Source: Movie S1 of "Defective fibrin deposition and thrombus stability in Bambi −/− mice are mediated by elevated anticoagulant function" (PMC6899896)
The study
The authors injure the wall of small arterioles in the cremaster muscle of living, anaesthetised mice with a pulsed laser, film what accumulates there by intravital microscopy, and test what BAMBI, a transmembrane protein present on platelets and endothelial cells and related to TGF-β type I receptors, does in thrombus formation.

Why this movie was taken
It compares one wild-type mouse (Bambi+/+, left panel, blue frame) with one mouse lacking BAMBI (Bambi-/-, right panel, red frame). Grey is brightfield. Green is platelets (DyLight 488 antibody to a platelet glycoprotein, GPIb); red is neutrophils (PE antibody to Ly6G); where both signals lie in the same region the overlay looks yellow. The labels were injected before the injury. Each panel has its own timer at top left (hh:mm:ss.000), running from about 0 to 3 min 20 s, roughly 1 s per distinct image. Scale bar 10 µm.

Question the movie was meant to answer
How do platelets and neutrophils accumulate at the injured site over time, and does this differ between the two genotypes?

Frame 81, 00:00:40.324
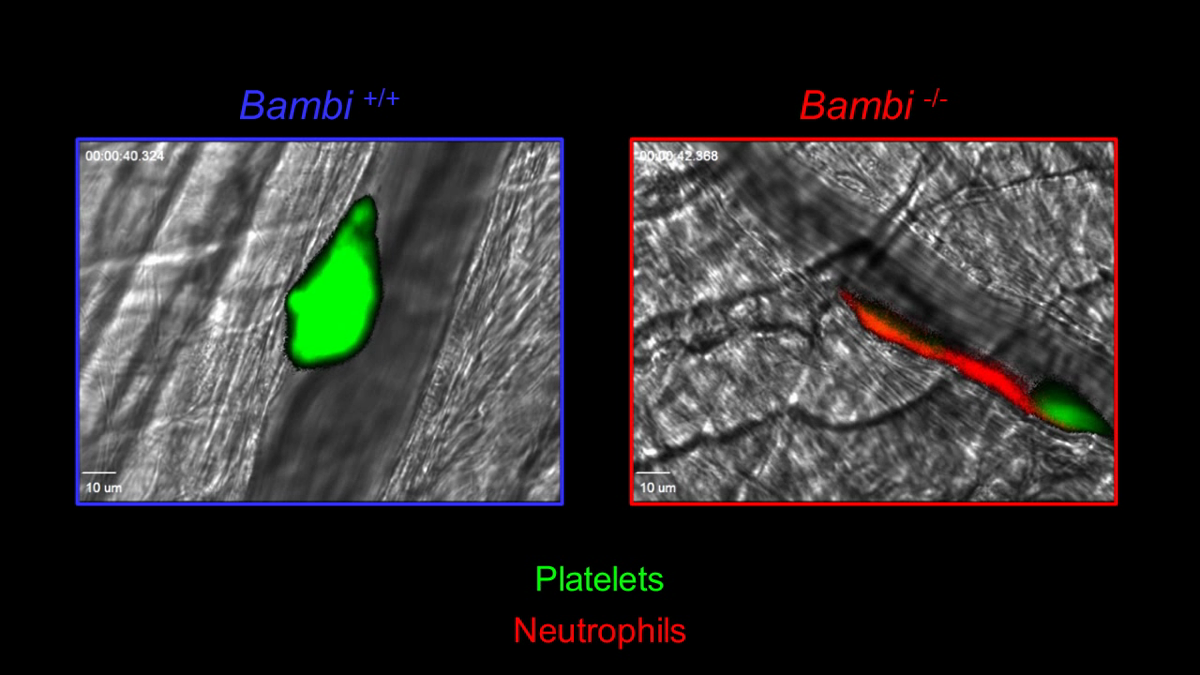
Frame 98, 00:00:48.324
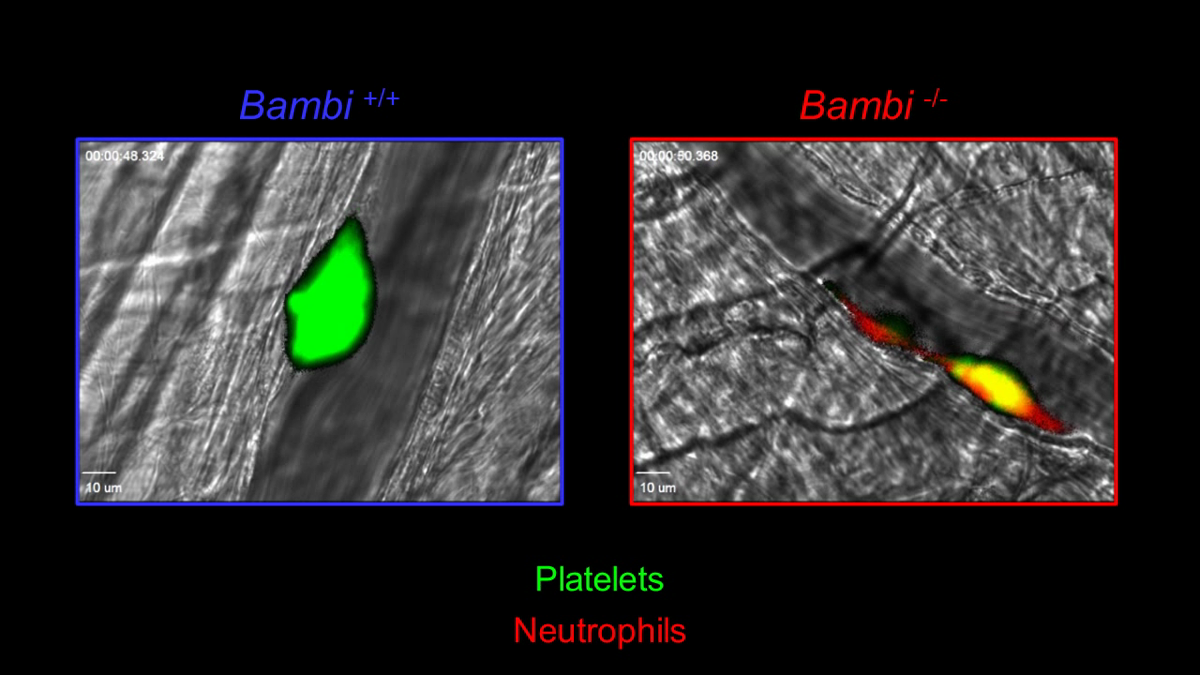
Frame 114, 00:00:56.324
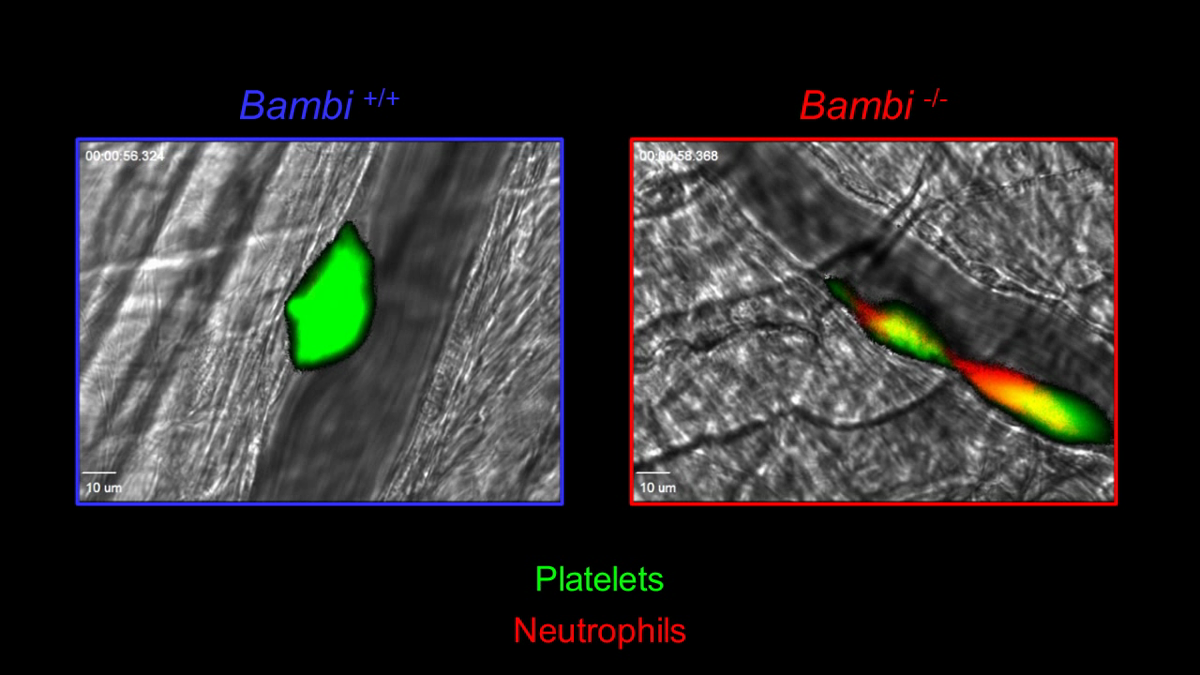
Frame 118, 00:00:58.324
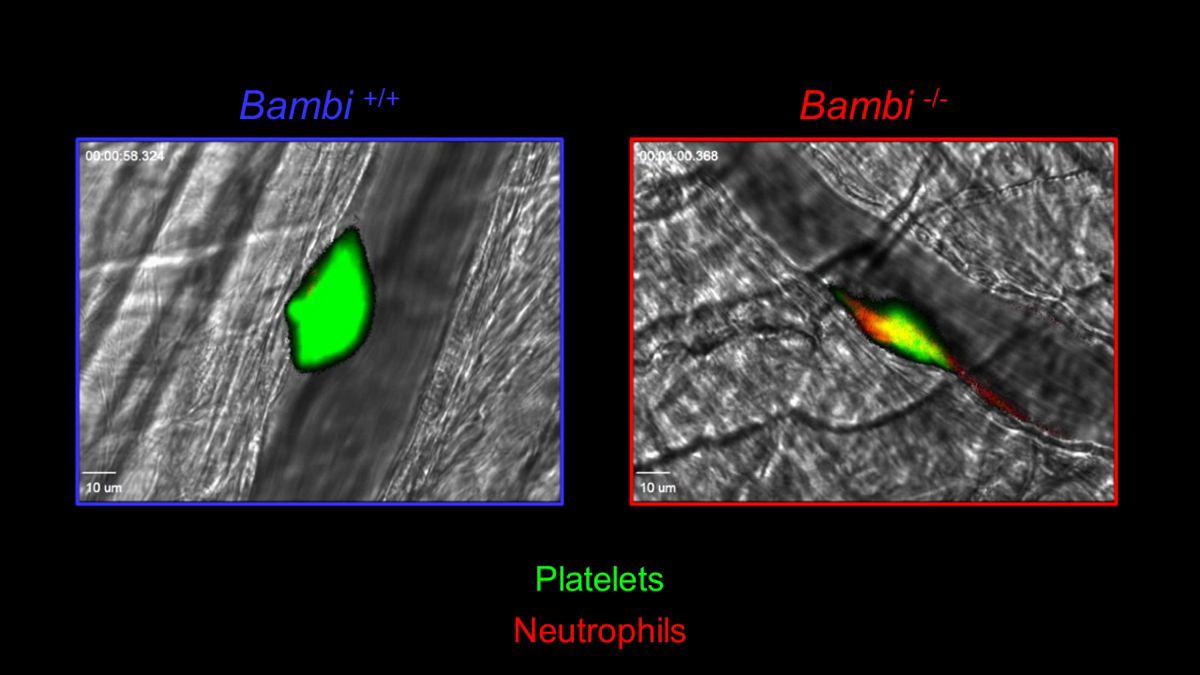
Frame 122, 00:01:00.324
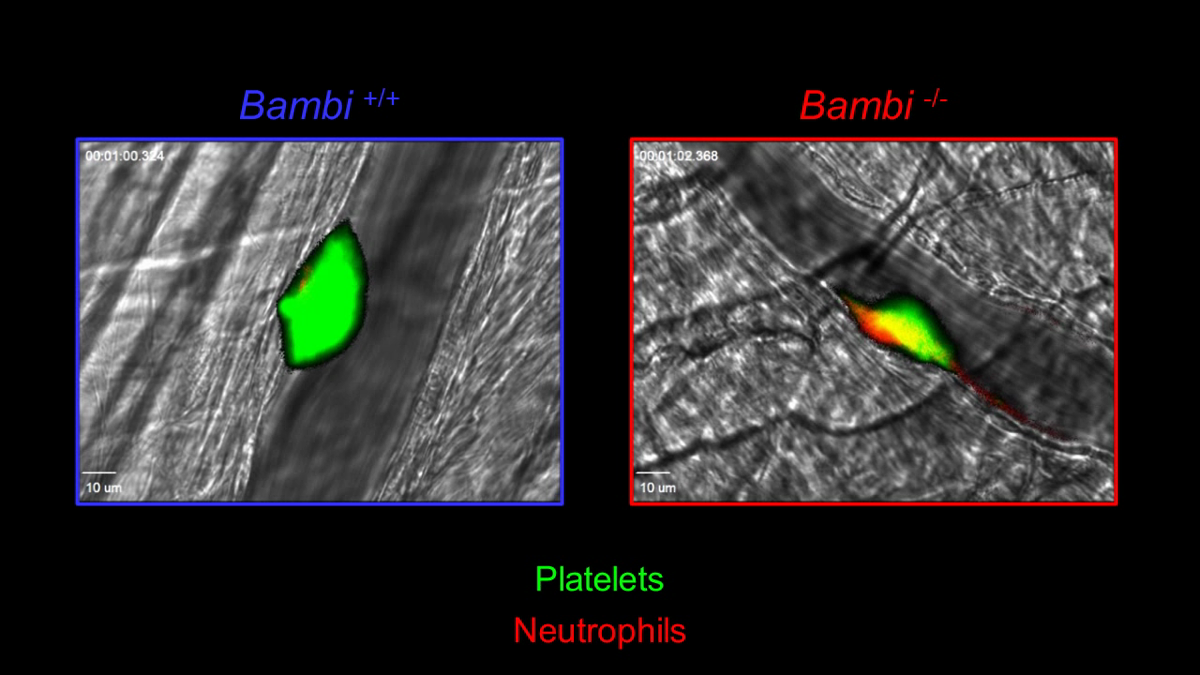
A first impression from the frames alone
A small platelet-only nub points into the wall, sits between two Ly6G patches, and disappears late. From about 0:34 a bright anti-GPIb nub a few micrometres wide projects from the base toward the wall. It stays at the same place while the tip, shell and core shrink and regrow. When Ly6G appears, it lies on both sides of the nub (clearly from about 1:24 to 3:07) but not visibly in it. By 3:13 the nub is no longer distinct and Ly6G signal occupies that corner. The notes do not explain this structure. Guess: platelets plug the laser hole or bind exposed matrix, anchoring the thrombus, and neutrophils sit on activated endothelium around it. Loss of the plug could then precede detachment. Saturated platelet signal may hide weak Ly6G in the nub.

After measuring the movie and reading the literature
Platelet nub at clot base follows focus
In one mouse arteriole clot a small platelet bump on the wall side is real, but its apparent appearance and disappearance coincide with refocusing of the microscope, and the neutrophil label runs unbroken just beneath it instead of flanking a platelet plug.

What cannot be tested comes first. This is one thrombus in widefield, without a wall label, depth or a second Ly6G film, so neither a plug in a laser hole nor anchoring can be shown.

After laser injury platelets pile up on the arteriole wall and neutrophil label gathers at the base. The first reader saw a platelet-only nub at the wall corner between two neutrophil patches, and suggested a plug whose late loss might precede detachment.

The nub is real: a bright bump about 5 by 2 µm that holds its place for over two minutes while the thrombus above shrinks and regrows. It is older than reported, clear at about 0:18 before saturation.

Its comings and goings largely follow focus. It is indistinct in 12 of 91 distinct images, in two runs, and its contrast there (37-87) does not overlap the other 79 (102-194). Seven of 90 image changes carry a brightfield step; nub contrast changes by a median of 42 at these and 7 elsewhere, and four of the five largest nub changes fall on steps. The fluorescence agrees: as the nub returns at 0:34 the wall-side rim sharpens and the lumen rim blurs, and at the late loss the reverse happens. The fifth large change, frame 332, comes one image before its brightfield step, but the whole thrombus sharpens in that same image, as sequential channel capture would give (inference).

Some measurements speak against this. Three of seven steps barely alter the nub. There is no graded relation across all changes (rho 0.008). The slow fade over frames 243-328 tracks focus and time equally. An earlier shape measure was weak. Part of the late drop comes with only a mild step, and Ly6G rearranges then, so real remodelling at 3:08-3:11 stays possible.

The flanking is mostly a colour effect. In the red channel Ly6G is one band. Five micrometres inward it continues beneath the nub in 51 of 51 images, at a median 91% of the weaker flank. It looks red where platelet signal is weak and yellow where it is strong. The nub lies wallward of the band's edge.

None of five other movies shows the same structure by eye. The paper does not describe it; Figures 1, 3, 4, 5 and 7 were opened. The nearest paper, PMC8445961, shows platelet pedestals on damaged vein adventitia.

A static aggregate in a wall dent remains plausible but ordinary. Its late "loss" is best read as refocusing, and the thrombus is still attached when the film ends.

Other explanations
1) Platelet plug in the laser hole, ringed by neutrophils, lost before detachment (first reader). For: fixed position, wallward, there from about 0:18. Against: both losses (2 of 2) begin at focal steps; signal is dimmed, not gone; Ly6G continues beneath it in 51 of 51 images; the thrombus is still attached at the end. Static aggregate in a wall defect: about 35%, untested (can coexist with the focus account). Loss leading to detachment: about 4%.
2) Genuine late loss or cover by Ly6G at 3:08-3:11: about 15%. For: part of the drop (188 to 147) comes at frame 381, where the step is mild (0.92), and Ly6G rearranges. Against: the largest focal step of the film (0.61) follows at 385 with the rim-blur flip.
3) Display effect alone: about 5%. It explains the red and yellow two-patch look; it does not explain the unsaturated nub at frame 37.
4) A neighbouring cell or tissue fold shaping the base: about 15%, untestable.

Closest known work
Nearest: PMC8445961 (opened). Mouse jugular puncture by 3D electron microscopy: local platelet pedestals on exposed adventitia, with extravascular capping; it notes that laser injury exposes adventitia but often makes no open hole. Same: small local platelet aggregates at a damaged wall. Differs: vein, needle, electron microscopy, no live film, no Ly6G. PMC6899896 (opened): same model and film, nub not described. PMC7664321 (opened): review of intravital models, no such nub in passages read. PMC3681659 (search result only): fibrin cap, different topic. Left as new: only an undemonstrated guess about one thrombus.

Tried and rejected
Whole-region phase correlation aliased along muscle fibres, replaced by local template matching. The opening-residue nub metric failed where bulk and nub are both saturated (69-126), and the chord metric was weak; both replaced by along-wall contrast, which separates the groups without overlap. That contrast measure was chosen after the images had been viewed. Simple bleed-through rejected: G saturated with R near 0 before frame 118. Other movies were judged by eye. Literature search covered open-access titles and abstracts only.

